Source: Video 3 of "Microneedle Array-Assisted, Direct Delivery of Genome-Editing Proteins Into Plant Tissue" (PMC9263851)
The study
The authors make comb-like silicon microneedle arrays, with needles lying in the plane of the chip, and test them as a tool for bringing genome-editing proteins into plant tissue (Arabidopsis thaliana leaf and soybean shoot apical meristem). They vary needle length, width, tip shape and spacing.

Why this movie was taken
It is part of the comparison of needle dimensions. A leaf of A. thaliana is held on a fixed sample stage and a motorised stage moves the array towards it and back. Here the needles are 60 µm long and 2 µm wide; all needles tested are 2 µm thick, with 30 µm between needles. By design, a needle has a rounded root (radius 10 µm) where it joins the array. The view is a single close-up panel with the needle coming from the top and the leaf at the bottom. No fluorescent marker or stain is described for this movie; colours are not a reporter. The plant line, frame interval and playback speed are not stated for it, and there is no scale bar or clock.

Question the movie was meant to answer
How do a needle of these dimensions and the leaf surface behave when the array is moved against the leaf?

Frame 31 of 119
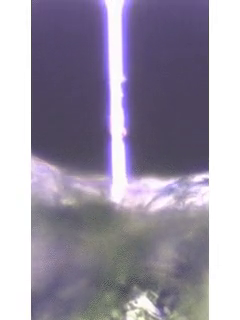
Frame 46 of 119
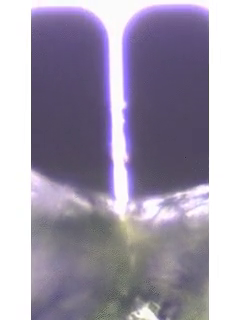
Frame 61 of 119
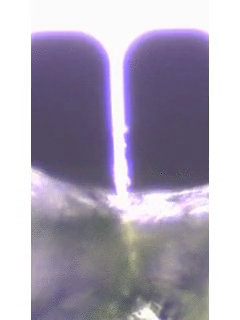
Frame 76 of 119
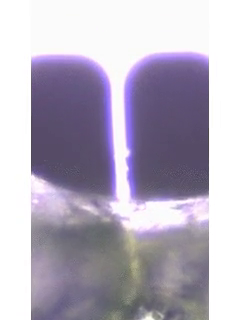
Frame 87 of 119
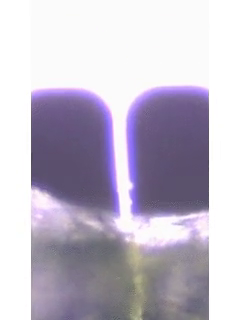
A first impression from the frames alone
The streak inside the leaf appears before the surface recoils, so the recoil may be a second step rather than first puncture. Seen: a yellowish glow starts at the end of the bright shaft by about frames 41-44 and is a pointed streak by 46-48. The epidermis keeps sinking until about frame 50, then springs outward by about 54-55 while the needle keeps its pace. The pinkish spur on the shaft is still outside the leaf, so its arrival at the surface cannot be the trigger. Inference: if the streak is the buried tip, the tip was already several micrometres inside before the recoil. The release could then be the outer wall and cuticle collar letting go of the shaft (stick to slip), or the tip breaking an inner wall. Known: stretched walls of turgid cells and compressed mesophyll store elastic strain. An entry with separate stages would matter for deciding which cell layer receives the cargo. If the streak is instead a crease ahead of the tip, the recoil could still be the first puncture.

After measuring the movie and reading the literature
Leaf springs back after a glowing streak appears
In the one needle insertion filmed closely, a yellow streak appears inside the leaf a few frames before the dented surface springs back, but the streak then moves with the leaf and not with the needle, so it cannot show that the tip was already inside.

A silicon needle 2 µm wide is driven against an Arabidopsis leaf. The first reader saw a yellow streak inside the leaf before the dented surface sprang back, and suggested that the tip was already inside, making the recoil a second step. There is one such event, in one of three movies.

The missing test comes first: no force record or wall label exists, so when the outer wall broke cannot be settled.

The sequence is real. The needle moves steadily at 1.6-1.8 pixels per frame (about 0.4 µm by Fig. 1C). The leaf is pushed in about 12 µm by frame 50, then rises about 13 pixels (3.3 µm) in six frames while the needle keeps its pace. Deep tissue returns too, by 6-6.6 pixels, so much of the recoil is the whole leaf unloading. It moves toward the needle, more at the surface, which is release of strain and not slip in the holder. The glow starts near frame 40 and its pointed part at frames 46-48.

The key inference fails. A buried needle should keep moving inward during the recoil. From frame 50 to 56 the streak moves back 5.7 pixels with the tissue (6.0-6.8), while the needle advances 9.6. From 56 to 70 it again follows the tissue (9.2 against about 9), not the needle (22.3). The predicted tip passes the streak's end, and the streak lies 8-9 pixels off the shaft axis. It is a tissue feature made visible; how is untested.

Several measurements still favour earlier entry. By frame 50 about 9 µm of needle is out of sight and it has gained about 6 µm on the nearby surface; near frame 25 the visible end stops following the needle. Epidermis 3-6 µm from the shaft moves at only two thirds of needle speed before the recoil, so a dimple hiding the tip would have to be narrow. It remains possible. I favour a main puncture at frame 50 (about 55%) over two-stage entry (about 33%).

Video 2 is a failed insertion without recoil and Video 1 is too coarse, so repetition is untested. The paper cites Video 3 only as successful insertion, and its figures of insertion show endpoints. Indentation, rupture and sliding are familiar in needle mechanics, and sudden puncture of Arabidopsis epidermal cells has been noted. What is new is one measured plant example.

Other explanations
1. Two-stage entry (about 33%): outer wall breached by about frame 25, and frame 50 is an inner wall breaking or the cuticle collar slipping. For: items (a)-(d) above; the predicted tip reaches the streak's depth (253-256 against 257-259) as it lights at frames 46-48. Against: 1 event, no force or wall label, a narrow dimple gives the same picture, the frame-25 change is small, and the streak is tissue-fixed and off axis.
2. Streak is the buried needle or tip (about 5%, about the streak only). For: roughly tip-deep at frames 47-60. Against: it moves opposite to the needle at recoil, its end is about 15 px ahead of the tip at frame 48 and 16 px behind at 70, and it lies 8-9 px off axis. A bent needle seen through a window fixed in the tissue keeps this above zero.
3. Leaf slipping in its holder (about 3%). Against: slip under a push carries the leaf away from the needle; it springs toward it, more at the surface than at depth. Local unloading of the tape is not excluded as part of the bulk return.
4. Splice, camera jump or compression (under 2%). Against: needle and array edge keep their speed through the recoil.
5. Spur catching: excluded, it is about 8 µm outside the leaf at the recoil.

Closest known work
Nearest opened: PMC13024575 (passages): needle insertion into porcine liver and kidney with contact, rupture and friction stages and layer-dependent force. Same general sequence; differs in scale and tissue, and it measures force.
PMC9263851 (source, opened): same movie, reports success only.
PMC2435237 (opened, passages): microneedle on Arabidopsis cotyledon epidermis; advancing too far punctures the cell with sudden disruption, and a tungsten tip shows as a line of reflected light. No recoil kinetics.
PMC7341084 (opened, passages): silk needles in plants with a single penetration force per tissue; far larger needles.
PMC8032717 (opened, passages): nanoneedle penetration force and indentation length in HeLa cells; no wall or tissue.
PMC13604426 (abstract only, not opened): number of penetration events per single cell with AFM.
PMC8580960 (abstract only, not opened): force and audio signals of puncture events.
What is left as new: only the measured indentation and recoil of one Arabidopsis leaf under one 2 µm needle. My 10 searches were narrow, so absence of a plant match is weak evidence.

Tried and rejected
Bright shaft end as tip throughout: rejected, it tracks the needle only in frames 10-16, then lags. A first scale from the root radius put the tip at the bright end in frame 46; Fig. 1C and the directly seen early tip gave y 253 instead. Shaft correlation after frame 53 failed, so the array edge was used. Streak-end thresholds before frame 40 gave spurious ends. Dimple-or-entry test beside the shaft did not decide: boxes closer than about 3 µm overlap the shaft or streak, and in frames 43-49 several left-hand boxes fail (about 0 px/frame with large error). Video 1 edge tracking was limited by edge jumps and resolution; the Video 2 template is unreliable after about frame 80.

